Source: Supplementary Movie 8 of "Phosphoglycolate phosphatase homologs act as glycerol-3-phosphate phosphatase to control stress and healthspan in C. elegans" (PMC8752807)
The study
The authors delete or overexpress the worm homologues (pgph-1, pgph-2, pgph-3) of the mammalian enzyme PGP/G3PP, which in mammalian cells hydrolyses glycerol-3-phosphate to glycerol. They test what this does to metabolism, stress responses, lifespan and movement with age, on normal and high-glucose plates.

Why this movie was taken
It is the last of a set of eight representative locomotion videos of day 9 animals (control and three pgph-2 overexpressing lines, on normal or 2% glucose plates). This one shows line pgph-2 oe6 on a 2% glucose plate. Greyscale view of the agar surface, one panel, no fluorescent marker shown. The methods say locomotion was filmed for 30 s with a worm-tracking system and analysed for speed, peristaltic speed and body bends per second. 422 frames; frame interval and exact clip duration are not stated, and there is no printed clock or scale bar.

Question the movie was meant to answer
How does a day 9 animal of this overexpressing line move on a high-glucose plate, for comparison with a control animal?

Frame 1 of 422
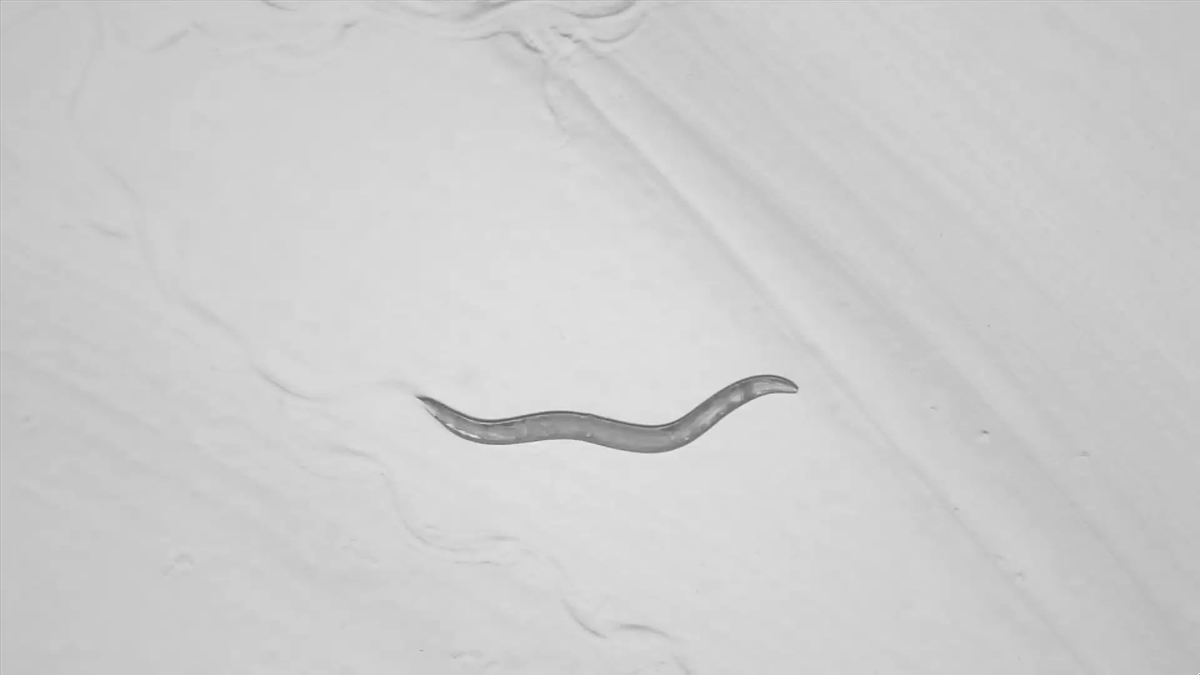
The animal is an adult *C. elegans* hermaphrodite on day 9, an age when crawling usually declines. It lies on its side, so it bends dorsoventrally. Cholinergic motor neurons contract body-wall muscle on one side while GABAergic neurons relax the other, and stretch feedback passes each bend along the body. During forward crawling, B-type motor neurons send bends from head to tail, and the cuticle pushes against the groove the body presses into the agar.

This line overexpresses PGPH-2, homologue of a phosphatase that turns glycerol-3-phosphate into glycerol. Under 2% glucose, that could divert excess glucose carbon away from lipid synthesis and so lessen damage to muscle or neurons. The movie tests the outcome, movement, without showing metabolism.

The worm now holds a smooth, shallow wave, with alternating bends along its whole length and no slack or kinked segment, so its dorsal and ventral muscles still seem coordinated. The blunt end, with a paler region that is probably the pharynx, is the head, and the sharply tapered end is the tail. A faint groove meets the tail, suggesting it arrived head first, although a still cannot show speed or whether it is moving now. The darker trunk is mainly intestine and gonad.

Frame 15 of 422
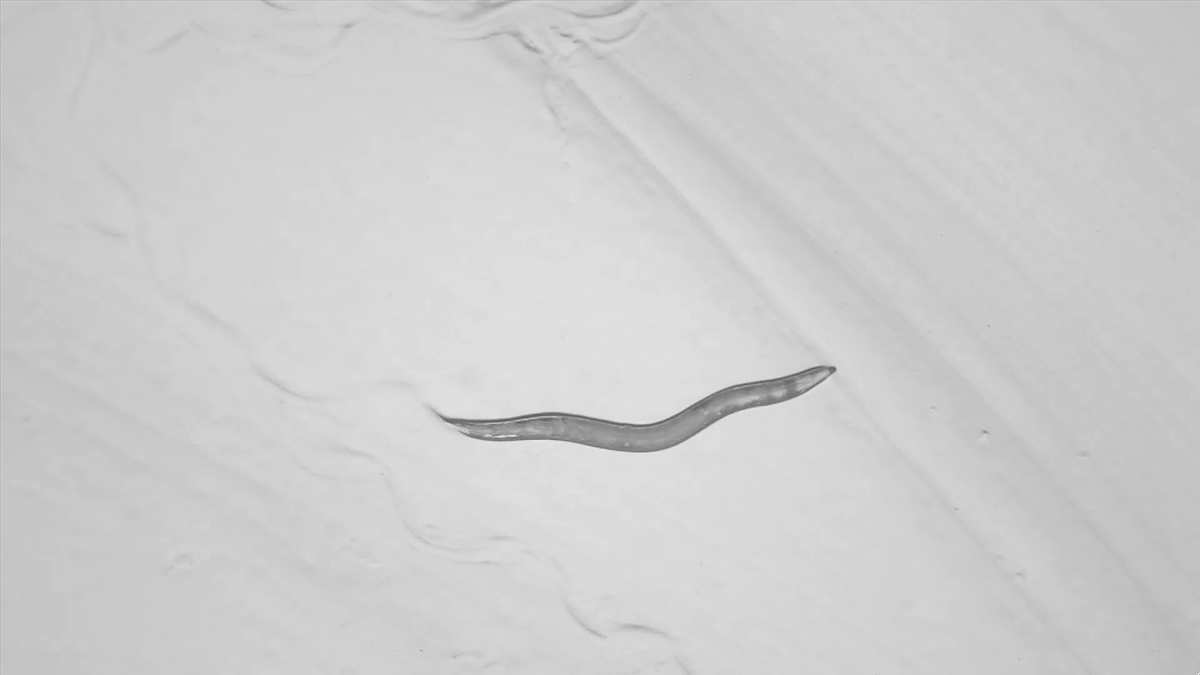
The worm is crawling forward, confirming that it travels blunt end first. The head has advanced by roughly a tenth of a body length, and the tail has slid along the path left by the trunk. The midbody bends stay almost fixed relative to the agar while the body passes through them, so each bend is moving backward along the animal. This suggests that the bends grip their groove with little slip and that body-wall muscle is turning a travelling wave into thrust, probably through B-type motor neurons and stretch feedback.

The head has also swung from one side to the other, adding the next bend. Head motor circuits probably relaxed the shortened muscle and contracted the opposite side, setting the path the trunk will follow.

Compression holds back the outline between image refreshes, so the apparent pause and sudden step say nothing reliable about gait. Coordination looks intact, but one short advance cannot show a benefit of PGPH-2 without the control.

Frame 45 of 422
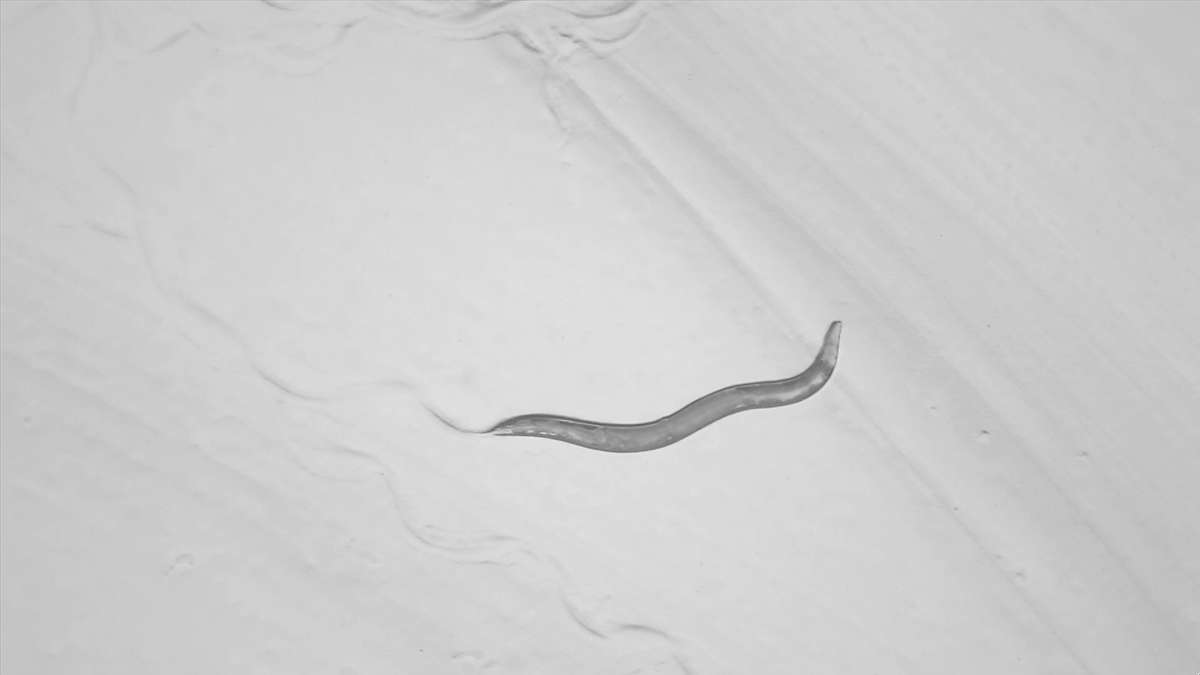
The worm keeps crawling forward while its head makes a turn much deeper than the shallow trunk waves. The neck bends steadily to one side until the nose hooks over, then the tip uncurls while the bend just behind it persists. The front has therefore begun to release first, as expected if each bend starts in the head and passes backward. Head motor neurons such as SMD and SMB, which set head-bend depth in other studies, probably drive this by contracting neck muscle on one side.

The trunk bends stay nearly fixed on the agar, and the tail draws forward by about a tenth of a body length along the existing groove, so posterior muscle still contributes to orderly thrust.

The turn occurs where the head reaches a ridge or furrow in the agar. Touch, exploration or spontaneous steering could explain it, and the trunk has yet to follow. This neck flexibility at day 9 argues against severe stiffness, but does not identify PGPH-2 as the cause.

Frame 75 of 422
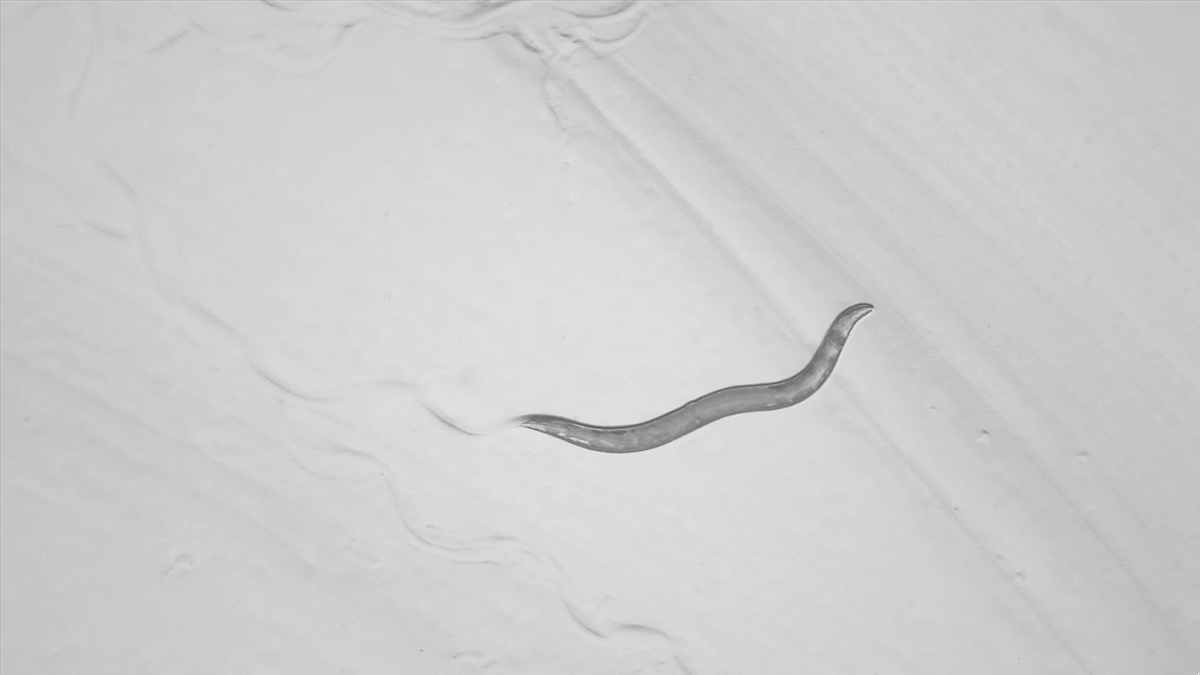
The worm has turned its steep neck bend into an ordinary travelling body bend and started the opposite one. The pharynx slides through the bend, so its apex, just behind the pharynx earlier, now lies farther back in the front trunk. This supports the earlier inference that the trunk would follow the head. Meanwhile, the nose gradually curls the other way from about frame 50, probably as head motor neurons switch contraction to the opposing muscles.

At the rear, the arch nearest the tail has almost run off the body, and the body advances about 8% of its length, leaving fresh groove behind it. The bends do not hold the agar perfectly: the neck and trunk bends drift backward over it by about 2–5% of a body length. Part of the wave therefore slips, which probably contributes to this interval's smaller advance than the one before. Anterior and posterior muscles still remain phase-coordinated.

The worm pushes on past the agar ridge without reversing, so strong touch avoidance is unlikely, although touch-modulated steering remains possible. Progress is steady but unhurried; whether that is fast for day 9 on high glucose needs the control.

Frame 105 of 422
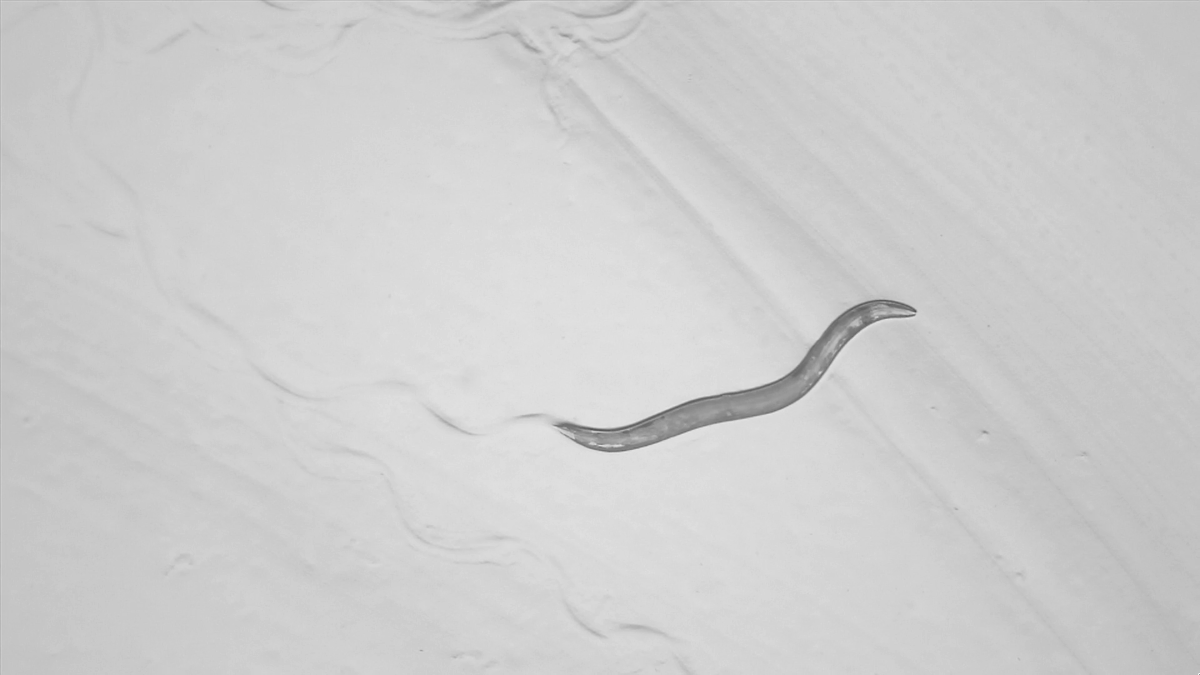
The worm has completed the counter-bend that began at its nose and is pulling its neck through it. The head slides past the apex of the new arch, which now lies over the pharyngeal region. Head muscles on the newly shortened side probably contract first, with motor circuits and stretch feedback then recruiting the neck.

This counter-bend returns the nose roughly to its earlier heading, but it is shallower than the swing before it, about 55° against about 80° for the neck. The two do not cancel, and the axis of the whole body has rotated by about 15–20° since frame 1 toward the side of the deep swing, so that swing belongs to a real turn. The head is moving along the agar ridge zone without stopping or backing up.

Farther back, the front-trunk bend opens slightly and the midbody is nearly straight, perhaps because the thicker trunk cuts the corner or contracts less strongly than the neck. The body still advances by about 8% of its length, matching the previous interval: a flatter wave, but no loss of forward drive so far.

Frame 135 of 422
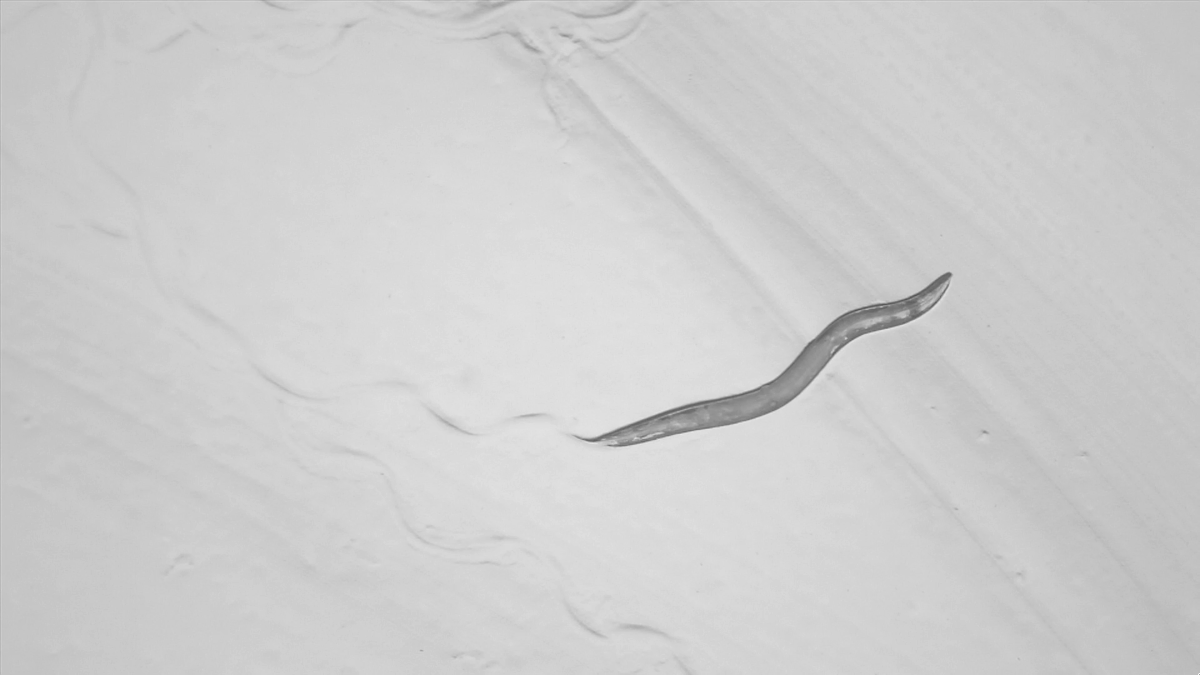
The worm has started the next head bend, back toward the side of the earlier deep swing, so its head motor circuits keep alternating between opposing muscles. The nose holds its old curve briefly, then straightens and curls the opposite way from about frame 112. The tip leads and the pharyngeal region follows. Meanwhile the neck slides through the counter-bend, so its apex now lies just behind the pharynx, again showing a bend handed back along the body.

At the rear, the last arch has nearly run off the tail and the back half is almost straight. Even so, the body advances 10–11% of its length, more than in either of the last two intervals. Thrust is therefore probably coming mainly from the deeper front-trunk bends, with the rear partly pulled through.

The head has now curled to this side twice in about 95 frames. If the clip is 30 s in real time, that is roughly 7 s per cycle, slow beside typical young adults, but only the control can show whether it is slow for day 9.

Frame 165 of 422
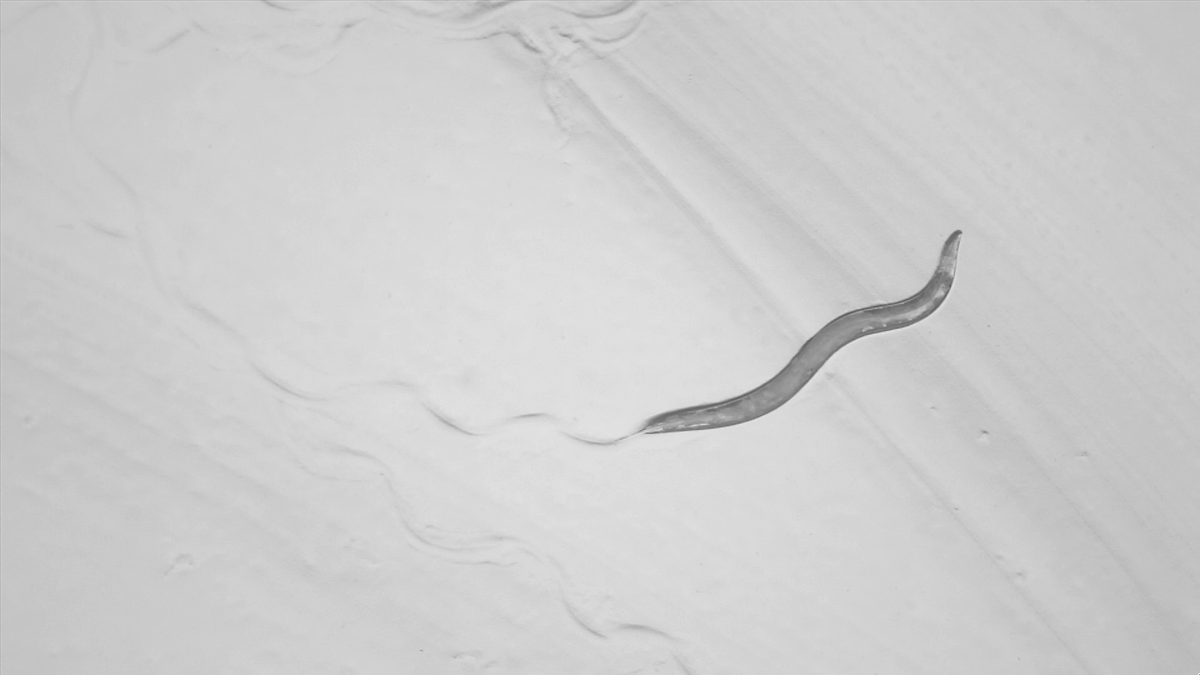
The worm is building the head bend it had just begun into a deeper neck bend and passing it backward. The nose tip curls first, then eases straighter while the curve grows behind it, so the apex now lies near the back of the pharynx. Head motor neurons probably start the bend in the foremost muscles and then relax them, while neck motor neurons and stretch feedback extend the contraction backward. At the very tip, a slight turn to the other side may be the start of the next counter-bend.

The front-trunk arch still holds its place on the agar as the body slides through it. The deeper trunk bend now occupies more of the rear half, which is no longer almost straight. The earlier flattening was therefore at least partly a matter of wave phase, not fixed posterior weakness, although the rear could still be following the groove passively.

The tail draws forward by roughly a tenth of a body length or slightly more, so drive continues without a pause or reversal.

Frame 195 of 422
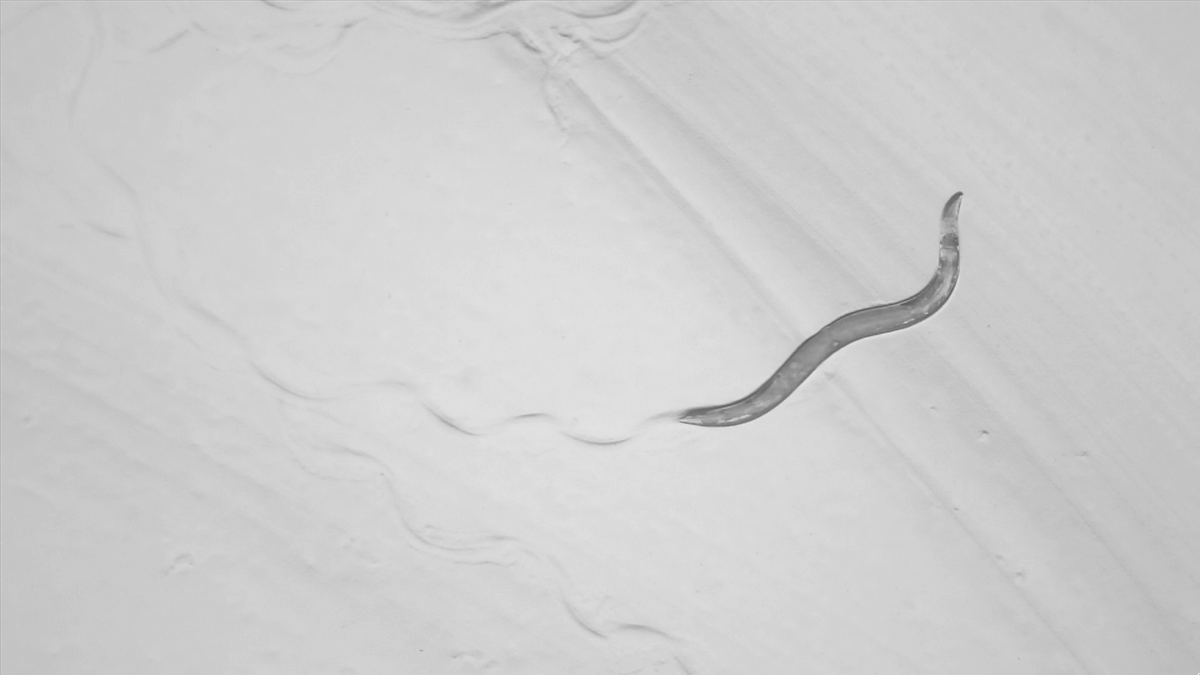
The worm lets go of the deep neck bend at its nose and commits to the counter-bend, but only after a hesitation. The slight opposite turn I noted as a possible start at frame 165 did not hold: the nose swings back toward the old side by about frame 175, then crosses over from about frame 180 and stays there. This is probably a small, quicker head swing, like foraging movements in other worms, laid over the slower crawling rhythm and perhaps helping the animal sample the agar.

The neck bend meanwhile stays nearly fixed on the agar as the pharynx slides past it. A dark swelling that is probably the terminal bulb now lies ahead of the apex, so front-trunk muscle has inherited the bend.

At the rear, the trailing bend passes into the last part of the body and the tail advances about a tenth of a body length, much as before. Forward drive therefore continues through the head's hesitation, suggesting that trunk rhythm and head steering are partly separable.

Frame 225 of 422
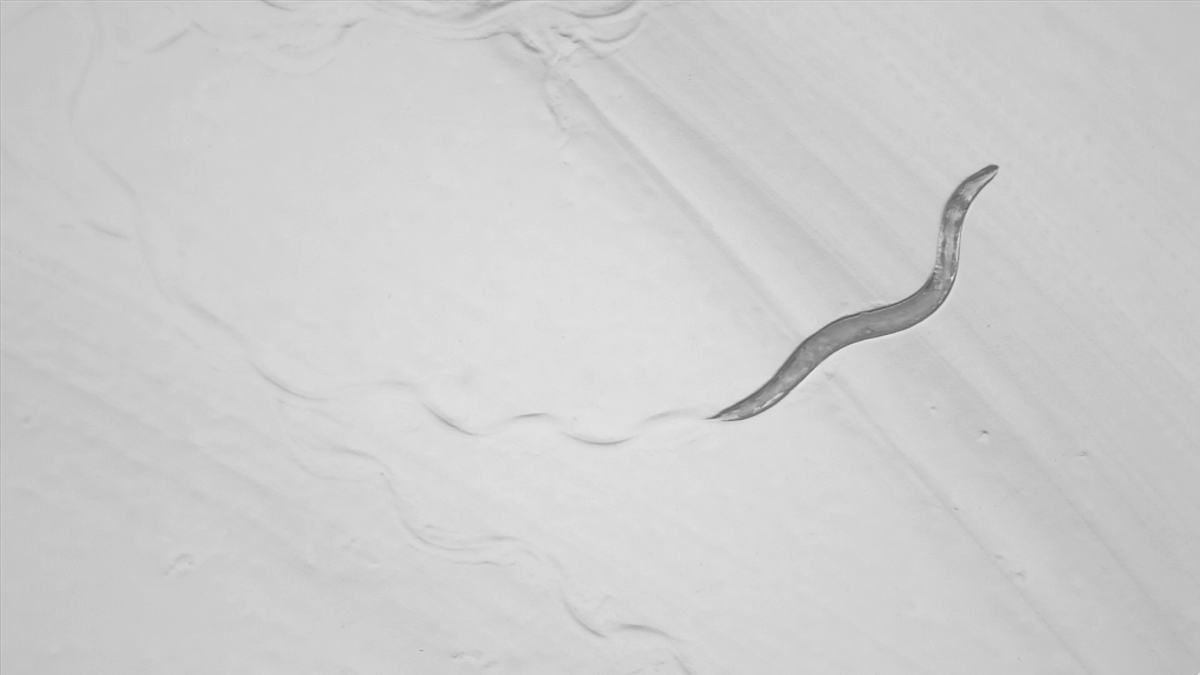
The worm carries out the counter-bend it had committed to, this time without hesitating. The nose curls steadily further to the new side until it sits nearly at a right angle to the neck, then its tip straightens by the last frame while the curve persists behind it, with its apex now near the probable terminal bulb. The foremost muscles are therefore probably relaxing as contraction passes to the neck; image refresh may make that final release look more abrupt than it was.

More of the front trunk slides through the older bend, which drifts back over the agar by only about 3% of a body length, while the trailing bend runs off the tail and the rear straightens again. This fits the phase-dependent flattening noted earlier. The body advances about 9% of its length, much as before.

The previous curl to this side began roughly 130 frames earlier, against about 95 for the opposite side. The earlier nose hesitation may have lengthened this cycle, but two intervals cannot establish slowing.

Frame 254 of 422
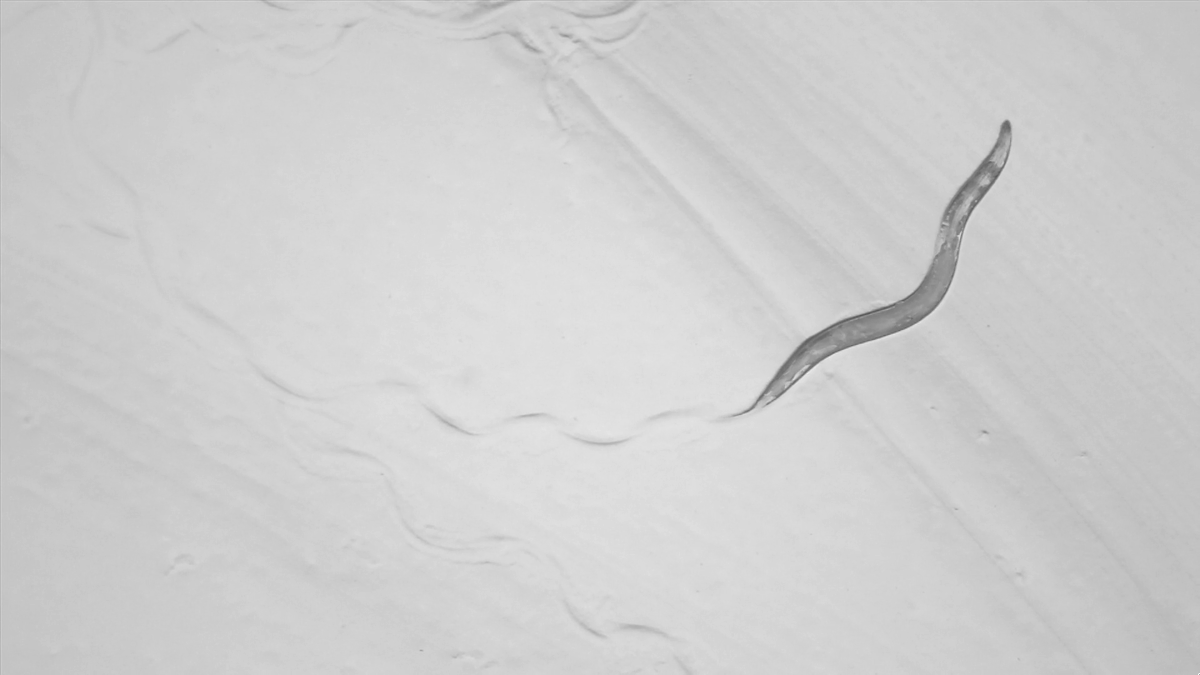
The worm finishes unwinding its counter-bend and begins the next head bend, back toward the side of the deep swing. Its nose straightens first and holds fairly straight while advancing, then curls the other way from about frame 249, although image refresh may exaggerate the last step. Head motor circuits are probably handing contraction to the opposing muscles.

The counter-bend loses depth and stays almost in place on the agar while the probable terminal bulb moves ahead of it, so its apex now lies in the neck. The older bend behind it passes from the paler front trunk into the darker trunk. That tissue boundary advances about 10% of a body length and the rear trunk 9–10%, showing real progress through the bend at both ends; the tail tip itself is hard to place where it merges with the groove.

Curls to this side are now about 135 frames apart, against roughly 95 before. This cycle includes the earlier hesitation, so it is not independent evidence of slowing.

